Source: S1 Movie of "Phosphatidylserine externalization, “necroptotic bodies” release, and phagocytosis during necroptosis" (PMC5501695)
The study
The authors induce apoptosis (TNFα + SMAC mimetic) or necroptosis (the same plus the caspase inhibitor zVAD) in cultured cells, and use dyes and live imaging to study changes in the plasma membrane during each form of cell death.

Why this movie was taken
It is the untreated control of a set of U937 movies; the others show cells given death stimuli, with or without an inhibitor. U937 is a human myelomonocytic cell line. Annexin V-FITC (green) binds phosphatidylserine, a lipid; propidium iodide, PI (red), is a dye that does not cross intact membranes and binds DNA or RNA. The colours are overlaid on what appears to be a transmitted-light image (grey cell outlines). Single panel, real-time fluorescence microscope (EVOS FL Auto), pictures stated as every 15 min. No clock or scale bar is visible in the two frames seen; total duration is not stated, and the file contains many repeated frames, so movie frames may not match pictures one to one.

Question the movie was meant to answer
Without any death stimulus, how does annexin V and PI labelling of individual cells change, if at all, over time?

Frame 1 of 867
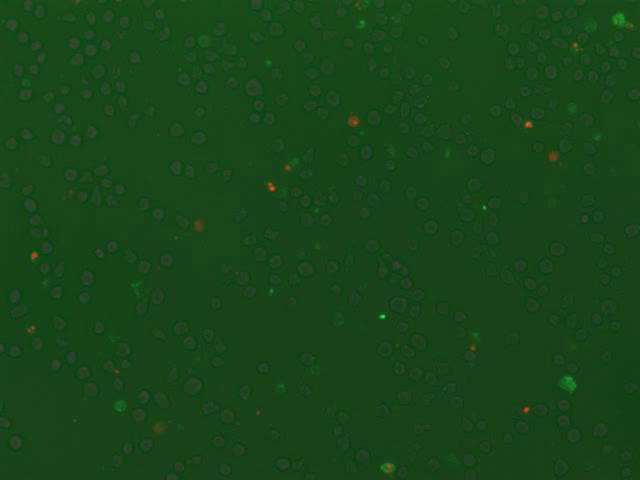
These U937 cells, human myelomonocytic cells that normally grow in suspension, are being watched for how well they maintain their plasma membrane without any death stimulus. In living cells generally, ATP-driven flippases keep phosphatidylserine on the inner leaflet, hidden from annexin V, and the intact bilayer keeps PI away from nucleic acids. Apoptosis typically activates scramblases and disables flippases, exposing the lipid before the membrane leaks. Annexin V alone therefore suggests exposure on a still-sealed membrane, but once a membrane is permeable annexin V can also reach the inner leaflet. This control will show how often cells cross either threshold spontaneously.

Most of the population is intact now: the great majority of the few hundred rounded cells carry neither label above the background, which is probably unbound annexin V-FITC in the medium. A small minority is already dying or dead. Some cells and small particles, possibly debris or vesicles, bind annexin V without obvious PI, while a few cells carry both. Other bodies hold PI, either in compact, sometimes clustered spots that may be condensed or fragmented nuclei, or spread more diffusely, as in a leaky corpse. Because these were present at the start, they probably reflect normal culture turnover or handling damage, and one frame cannot tell which death pathway produced them.

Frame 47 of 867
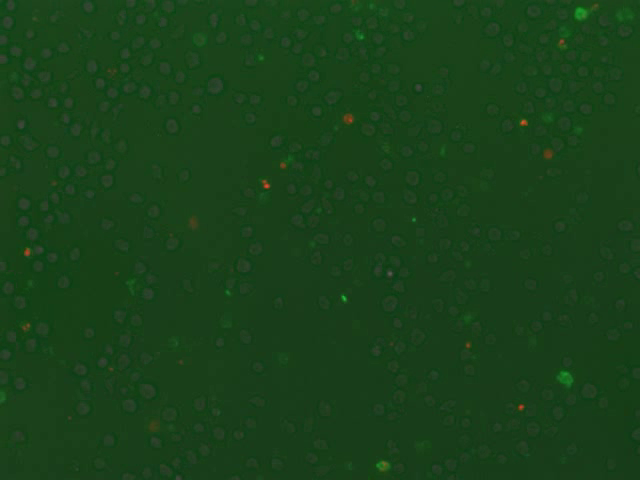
The untreated population is holding its membrane barrier: nearly all the rounded cells stay free of annexin V and PI, and I cannot identify one that clearly goes from unlabelled to labelled. The interval spans nine picture changes, a little over two hours at the stated spacing, so spontaneous death is slow here, as expected if flippases keep working in healthy cells.

What does change is position. Unlabelled cells shift and regroup, as loosely settled suspension cells can. One annexin V-positive cell drifts to the field edge, and two small annexin V-bright particles travel past their neighbours, so they are not firmly attached. The annexin V-labelled cell now near the upper right edge enters from outside the field already labelled, so it is not a new lipid exposure.

Most PI-positive bodies keep their spacing and compact or diffuse form, which suggests settled corpses. This supports the earlier view that much of the labelling was inherited from before imaging.

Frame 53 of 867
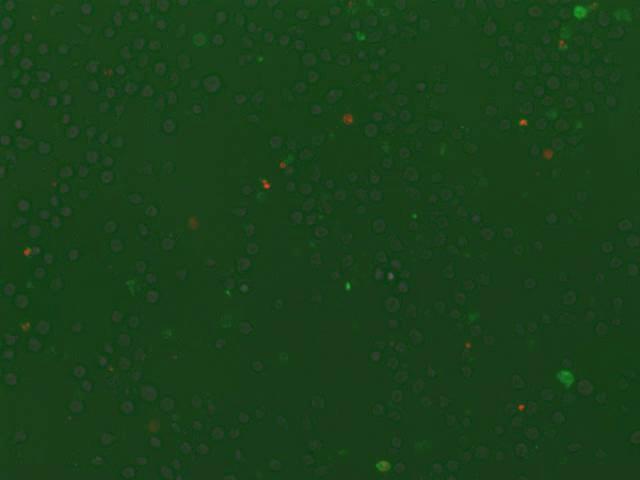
The untreated cells keep their membranes sealed and phosphatidylserine hidden over this short interval, probably one or very few pictures. I find no cell that clearly gains annexin V or PI.

The brightest annexin V-labelled cells without obvious PI, near the upper right and lower right, stay that way. Their exposed lipid is therefore not followed by detectable PI entry here, which fits a membrane still closed to the dye, though the interval is too short to show how long that state lasts. The double-labelled cell at the lower edge also looks the same.

Unlabelled cells shift by a fraction to about one cell width while most PI-positive corpses stay put, so the cells are moving relative to the corpses, by crawling or by passive drift. The small elongated annexin V-bright particle moves and turns, as a loose fragment would. The annexin V-positive cell at the left edge leaves view, which is not loss of label. One unlabelled cell in a central cluster looks more refractile, perhaps from rounding or a focus change, but it shows no sign of death.

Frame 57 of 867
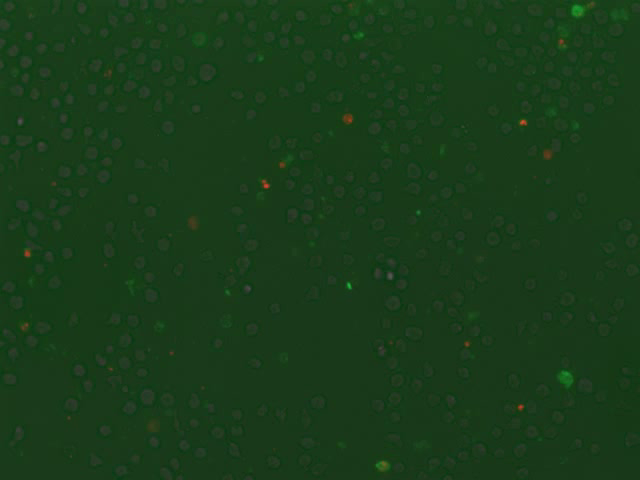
The untreated cells keep their phosphatidylserine hidden and their membranes sealed, with one possible exception: a dim, flattened body right of the central cluster, invisible in the previous picture, now carries a trace of PI. It is too faint to call a death yet.

Elsewhere the behaviour looks increasingly like that of living, motile cells. Neighbours move by different amounts and in different directions, and several unlabelled cells on the left change from rounded to elongated, angular or pointed outlines, while the PI-positive corpses beside them stay almost still. A shared current would not readily produce this, so the mix now favours active, amoeboid crawling over the passive drift I left open. That probably reflects actin remodelling, which needs ATP, although actin is not imaged here.

The bright annexin V-positive cells near the upper right and lower right still show no obvious PI, so their lipid exposure has not led to detectable leakage. The refractile cell in the central cluster also remains unlabelled, so its appearance has not so far heralded death.

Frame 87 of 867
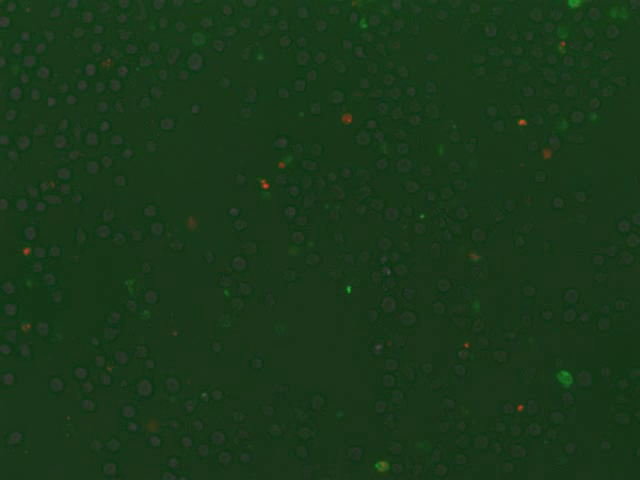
One body among the untreated population loses its membrane barrier here, the first spontaneous death I can follow. The dim, flattened body right of the central cluster, which carried only a trace of PI at the start, takes up PI over about four pictures, roughly an hour, and then holds it in an irregular, elongated shape. Annexin V stays weak beside the PI and grows only slowly, so I see no phase of lipid exposure before leakage. That fits early membrane rupture, with annexin V reaching the inner leaflet afterwards, although an exposure phase too weak to detect, or a corpse settling into focus, could look the same.

Beside the small mobile annexin V particle, an unlabelled body takes on a beaded, refractile outline. It binds neither dye, so if this is blebbing, it is running ahead of detectable lipid exposure.

Elsewhere most cells stay unlabelled and keep changing position and outline. The lower-right annexin V-positive cell still shows no obvious PI, so lipid exposure can persist without detectable leakage, while its upper-right counterpart moves to the field edge. The refractile central cell remains unlabelled. Spontaneous death occurs here, but rarely.

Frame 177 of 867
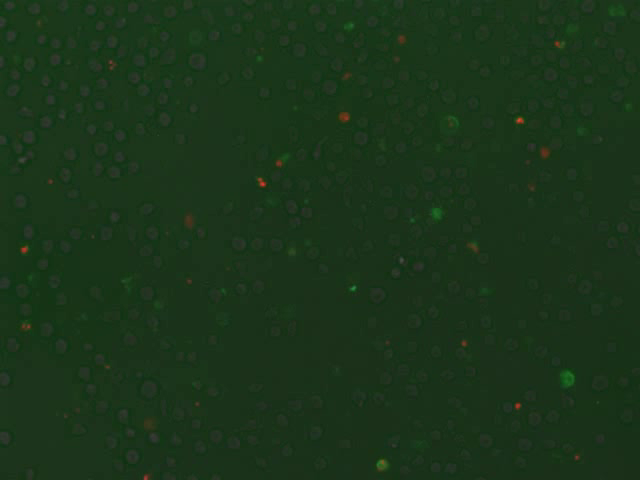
A few untreated cells now cross the death threshold, by visibly different routes. A body right of the upper centre is at first refractile and granular without label. It then gains annexin V, about four pictures later takes up PI in compact inner spots, and swells to nearly twice its width with a bright annexin V crescent on one side. Exposure, leakage and swelling therefore fall within one to two hours, and the PI spots, which stay steady, are probably fragments of its nucleus.

The beaded body beside the small mobile particle takes the slower route. It stays beaded and unlabelled for several hours, then gains annexin V late in the interval and brightens quickly without clear PI. Blebbing that precedes lipid exposure on a sealed membrane suggests apoptosis, although caspase activity is not measured.

Several faint PI-positive spots also appear, including one near the upper edge that strengthens steadily with no obvious annexin V phase. These may be newly leaky cells or bodies settling into focus.

The lower-right cell rounds up but still excludes detectable PI. The earlier leaky corpse keeps both labels while bending. Most cells remain unlabelled and keep repositioning, so death is asynchronous and confined to a minority.

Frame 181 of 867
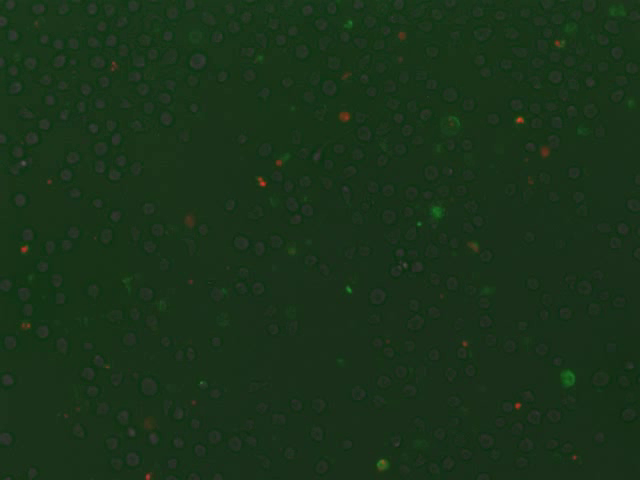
The untreated population stays almost entirely sealed over this short interval, and I cannot follow any intact cell into clear new annexin V or PI labelling. The two recent deaths hold their states. The large cell right of the upper centre keeps its annexin V rim and inner PI spots without gaining more PI, so it has already leaked and its nuclear remnants are not filling further. The cell beside the small mobile particle stays annexin V-bright without obvious PI. Its labelling was therefore not a passing flicker, and if scramblase activity is responsible, its membrane has not yet become detectably permeable.

A small annexin V-positive spot brightens in the lower left, and a faint one below the centre becomes slightly clearer. Both are smaller than most intact cells, so they are more likely vesicles or fragments moving or coming into focus than newly dying cells.

Unlabelled neighbours keep shifting by different amounts while the PI-positive corpses hardly move, consistent with continued active motility among the living cells.

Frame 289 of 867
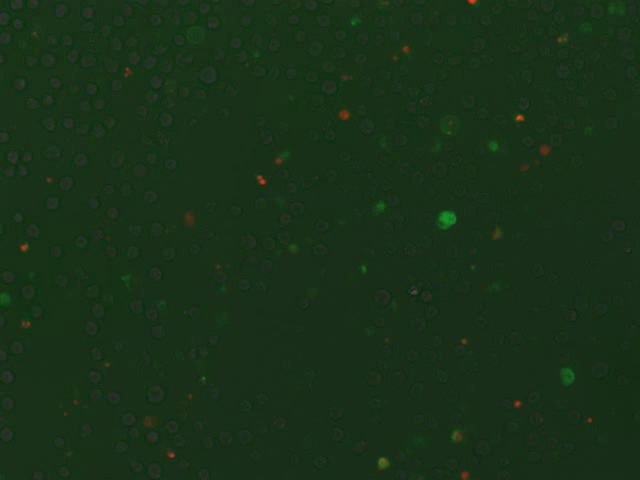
A few more untreated cells enter death here, and the cell beside the small mobile particle moves furthest along it. Its annexin V signal strengthens step by step while a dim, smooth bulge grows from its side, still without clear PI. That fits progressive phosphatidylserine exposure with continued blebbing on a membrane that still excludes PI, which makes apoptosis more likely, although caspases are not measured. The particle touches this cell and then separates, so some of the changing outline may come from that contact.

In the second half of the interval, two small bodies to either side of this cell gain annexin V alone and brighten, probably newly dying cells or fragments. Near the lower edge, another body takes the opposite order: PI comes up within about two pictures, and annexin V builds beside it over the following hour or so. Early rupture followed by annexin V reaching the inner leaflet would give this, although drift or focus may contribute.

The large rim-labelled cell loses its bright crescent but keeps a faint rim and its inner PI spots, so it persists as a leaky, swollen corpse. The lower-right cell still excludes detectable PI. Most cells remain unlabelled; their fainter outlines probably reflect focus or contrast, not loss.

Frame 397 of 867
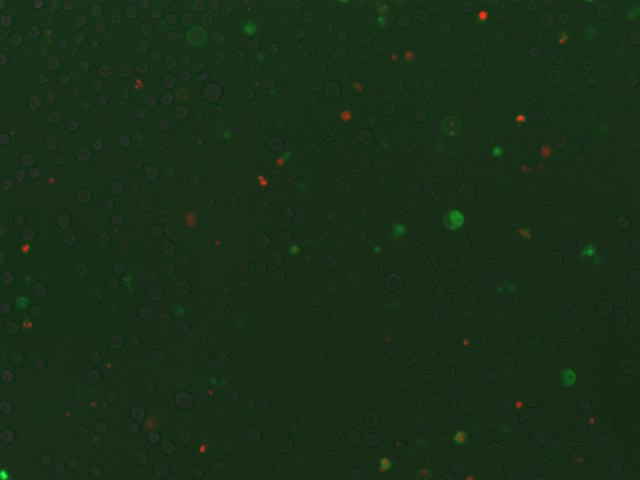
An untreated cell can now be followed from intact to annexin V-positive. Near the upper edge, a smooth, unlabelled, rounded cell turns beaded within about one picture early in the interval, stays beaded without either label for about three hours, then gains annexin V late on and brightens without PI. Breaking up before detectable lipid exposure fits apoptotic blebbing; apoptotic monocytes in other work form beaded protrusions that fragment (PMC7210108). Near the right edge, another beaded body gains annexin V from about a third of the way through, then resolves into an irregular cluster of lobes without obvious PI. Caspase activity is not measured in either.

The bright body at the lower-left corner may simply have moved in. The bright cell beside the mobile particle becomes rounder as its dim bulge fills out, with patchy annexin V, and still excludes detectable PI. The two smaller bodies flanking it remain annexin V-only. The rim-labelled cell right of the upper centre keeps its PI spots, while the one in the upper left has swollen since early in the movie but shows no clear leakage.

Near the lower edge, a PI-positive corpse is carried well past its original place and others appear, so new PI spots there need not be new deaths. Most cells remain unlabelled.

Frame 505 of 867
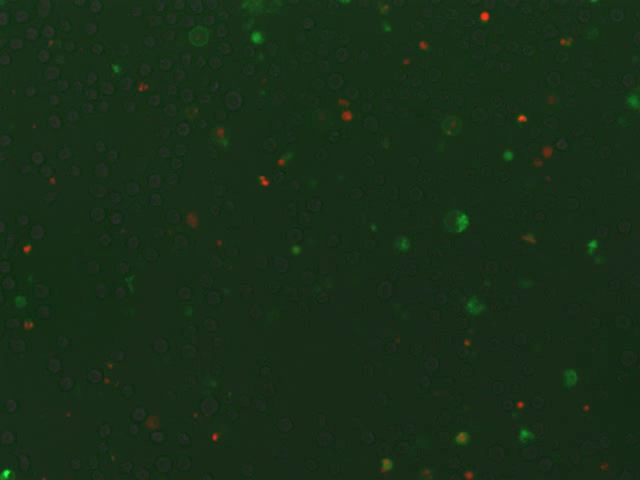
Spontaneous phosphatidylserine exposure continues in scattered cells, and one labelled body may now show the later step of leakage. In the upper left, a small annexin V-positive body gains PI beside its annexin V patch early in the interval and keeps both. That order fits exposure followed by permeabilisation, although an adjacent corpse could contribute. Late in the interval, a diffuse PI-positive body emerges toward the upper right with no annexin V phase before it, so leakage may come first there, or a body may be settling into focus.

Below the bright cell near the mobile particle, a new annexin V-positive cell appears faintly around mid-interval, then brightens and turns irregular without clear PI. Two others, near the right and lower edges, brighten similarly. These gradual rises fit progressive scrambling and probably blebbing.

The bright cell itself concentrates annexin V in a lobed cap, leaving a dim, smooth, rounded membrane on its other side, while the whole cell keeps slowly widening. The dim part may be a large bleb or swelling cell body. It still excludes detectable PI, as do the lower-right cell and the right-hand lobed cluster. Most cells remain unlabelled.

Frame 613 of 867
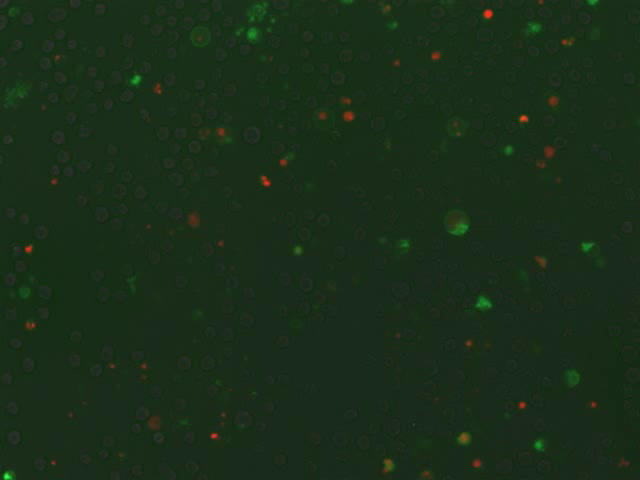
The bright cell once flanked by the mobile particle now loses its barrier, after about 18 hours of annexin V alone at the stated spacing. Weak, diffuse PI emerges early in the interval in its dim, rounded part and more than doubles by the end, while the lobed annexin V cap shifts around its edge. This order fits lipid exposure with blebbing, then swelling and secondary necrosis, as apoptotic cells often undergo in culture without phagocytes. PI inside the dim part suggests it contains nucleic acid, so it is probably swollen cell body rather than an empty bleb.

The upper-left rim-labelled cell also begins to leak: a small PI spot grows clear inside its long-standing annexin V rim. A faint cell above the centre and another toward the upper right gain strong PI centres steadily over many pictures, with only weak annexin V around them and none beforehand. PI probably reaches their nuclei slowly, though settling into focus may contribute.

New annexin V-only bodies appear at the upper right and far left, and small annexin V particles surround the upper-edge cluster, suggesting fragmentation. The lobed cell below the bright one compacts without clear PI, and the lower-right cell still excludes it. Most cells remain unlabelled.

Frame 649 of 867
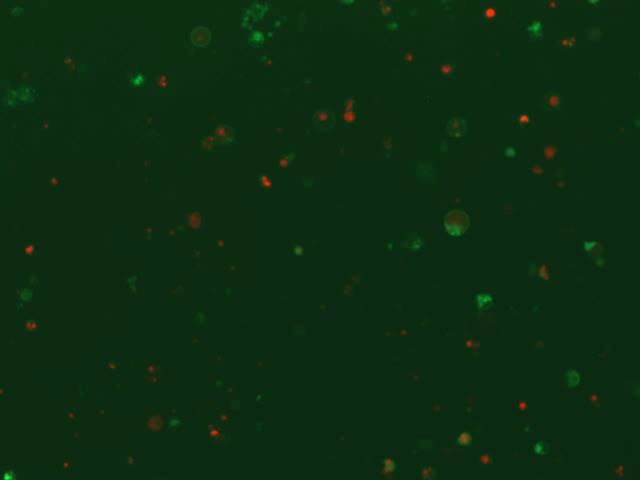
One further untreated cell probably exposes phosphatidylserine here. A cell-sized body between the rim-labelled cell right of the upper centre and the large capped cell gains annexin V from about mid-interval and strengthens without clear PI. Refractile beads lay at this site, unlabelled, before the annexin V rose, so blebbing followed by scrambling on a membrane still closed to PI is likely, although its blurred edge also allows a floating body settling toward focus.

The capped cell keeps its lobed annexin V patch and weak, diffuse PI, so its leakage was not transient, supporting secondary necrosis. The rim-labelled cell still holds two small PI spots without filling further, perhaps nuclear fragments in a stalled, leaky cell. To the lower right, an elongated PI-positive corpse changes orientation, probably passively.

The unlabelled cells vanish all at once in the last picture because the transmitted-light layer is missing, not because they died; few gain label beforehand. Faint rims and spots that become clear only then cannot be counted as new deaths. The PI inside the upper-left rim-labelled cell is different, because it was already present with the layer in place.

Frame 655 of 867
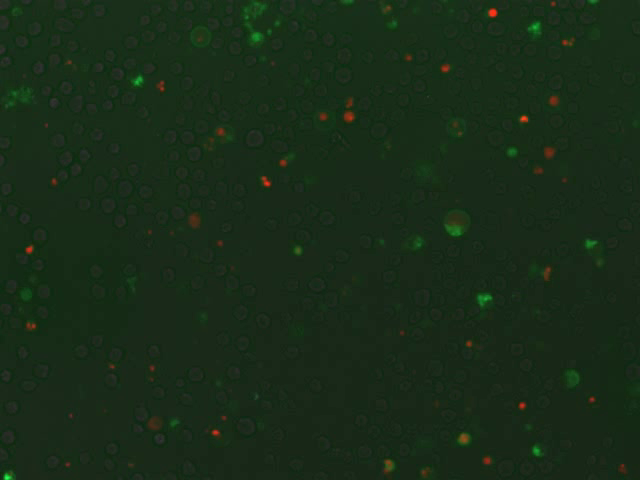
The untreated population is still mostly alive. With the transmitted-light layer back, several hundred rounded, unlabelled cells reappear across the field, confirming that their disappearance was a display change and not death or detachment. I can follow none of them into clear new annexin V or PI labelling over this short interval.

The dying cells also hold their states. The capped cell keeps its lobed annexin V patch and weak, diffuse PI, as expected once a swollen cell has become leaky. The compact lobed cell below it and the lower-right cell keep annexin V without obvious PI, so their membranes still exclude the dye detectably. PI remains inside the upper-left rim-labelled cell at about the strength it had before the layer was lost, so this is lasting dye entry and not an effect of the display. Many weak rims and spots look dimmer under the restored layer, so their fading does not indicate recovery or loss of label.

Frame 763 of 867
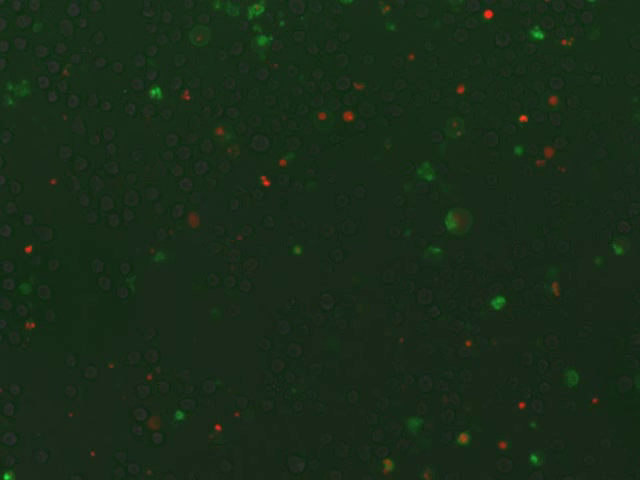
Several untreated cells that exposed phosphatidylserine earlier now seem to swell, taking on the capped cell's form. The right-hand lobed cluster gathers its annexin V into a patch beside a dim, rounded body that becomes clear from early in the interval; weak PI appears inside it just past mid-interval and persists, so it has probably begun to leak. A smaller cell just below the capped cell likewise develops a dim, rounded part without clear PI. This fits blebbing followed by loss of volume control, a step toward secondary necrosis. The capped cell keeps its diffuse PI while its patch shifts about a quarter turn, probably as the whole cell rolls.

The diffuse body above it brightens and resolves into annexin V-positive lobes without obvious PI, which supports an apoptotic cell, though settling into focus may add sharpness. New annexin V-only bodies emerge near the lower edge and left of centre. Both sites first show beaded, unlabelled material for about an hour or more before annexin V rises, which again suggests blebbing ahead of detectable lipid exposure. The lower-right cell still excludes detectable PI. Most cells remain unlabelled and keep repositioning, so death stays scattered and asynchronous.

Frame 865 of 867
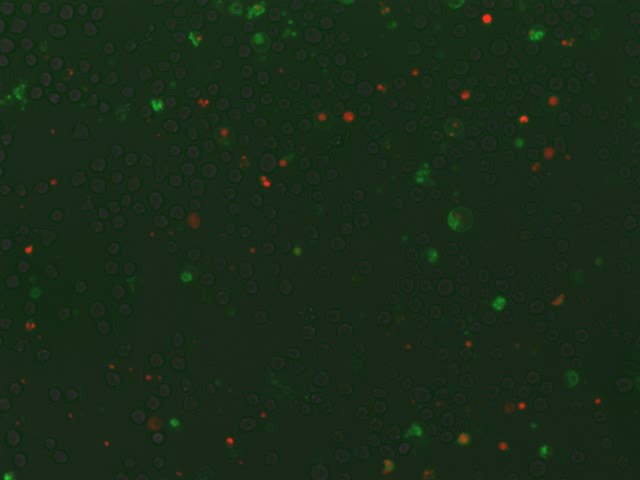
A swollen dying cell now seems to collapse, which would be a late step of secondary necrosis. The upper-left rim-labelled cell keeps its large, faint outline and inner PI spot until mid-interval; then, within one picture, a compact, lobed, annexin V-bright remnant with a PI spot against it takes its place. A balloon-like membrane has probably ruptured and crumpled, packing its annexin V into less space, so the brightening need not mean fresh lipid exposure. The small cell below the capped cell also loses its dim rounded part and becomes compact, but without clear PI, so a bleb may have retracted, detached or burst.

Elsewhere, annexin V-only bodies left of centre and near the lower edge brighten and become rounded or lobed, consistent with continuing apoptosis. The right-hand swollen cell leaves the field still only weakly PI-positive. The lower-right cell still excludes detectable PI. Near it, a dim PI body emerges in the last third and strengthens steadily in one place without annexin V, so slow leakage or settling into focus is likelier than drift. Most untreated cells remain unlabelled and keep moving, so the culture ends with only scattered death.

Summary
Healthy cells generally use flippases to keep phosphatidylserine on the inner leaflet, hidden from annexin V, while an intact bilayer keeps PI from nucleic acids. Most of these untreated U937 cells stay unlabelled throughout and keep changing position and shape, probably by amoeboid crawling. The file holds about 174 distinct pictures, roughly 43 hours if each is 15 minutes apart.

A minority is already labelled at frame 1. Later deaths take different courses. The best-followed cell is beaded and unlabelled for hours, gains annexin V near frame 155, swells, forms an annexin V cap, and takes up weak PI only from about 523, some 18 hours later: blebbing, exposure, swelling, then leakage, probably apoptosis with secondary necrosis. A cell right of the upper centre goes from annexin V to PI spots and swelling within one to two hours, by 145–165. The flattened body of frames 57–87 and a lower-edge body near 235 gain PI first or without a visible annexin V phase. The upper-left rim-labelled cell swells, leaks slowly after about 500, and collapses at 815. The loss of cell outlines at 649 is a missing image layer.

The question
Without a stimulus, most cells gain neither label. Scattered cells change asynchronously, often annexin V first, with PI following after about an hour, after many hours, or not before the movie ends; a few show PI first.

The movie answers this well for individual cells (125–145; 155 to 523; 303 to 373) and roughly for the population. With one fixed threshold, annexin V-positive objects rise from about 20 to 56 and PI-positive objects from 17 to 64, fragments included. The same PI count ends near 150 with TNFα plus SMAC mimetic and 310 with zVAD added, so induced death is far more extensive. Drift, focus and initial corpses still prevent an exact death rate. Annexin V before PI does not by itself prove apoptosis, since necroptotic cells can also expose the lipid before leaking (PMC6551822).

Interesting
1. Some cells turn beaded before they bind annexin V. Near the upper edge a smooth cell becomes beaded between frames 299 and 303, but annexin V rises only at 363–373, about three hours later. Other bodies do the same (75–155, 657–705), and many beaded cells lack annexin V in the TNFα plus SMAC mimetic movie. Blebbing may precede scrambling, or annexin V may bind too weakly to see at first; its unbound signal falls early on. The order is clear, the cause uncertain. A caspase reporter with a second phosphatidylserine probe would separate these.

2. The lower-right cell holds annexin V without obvious PI from frame 1 to 865. Its membrane may stay sealed, or it may contain too little nucleic acid to show PI. The persistence is clear, the cause uncertain. A DNA dye that enters living cells, a second impermeant dye and later detergent would test it.

3. Some dying cells are compact and annexin V-bright; others are large, with a weak rim around PI. The collapse at 815 turns one form into the other within a picture, so these can be stages of one route, though not necessarily in every cell. Tracking cells with caspase and MLKL reporters, with and without zVAD or a RIPK1 inhibitor, would show whether different death routes also contribute.

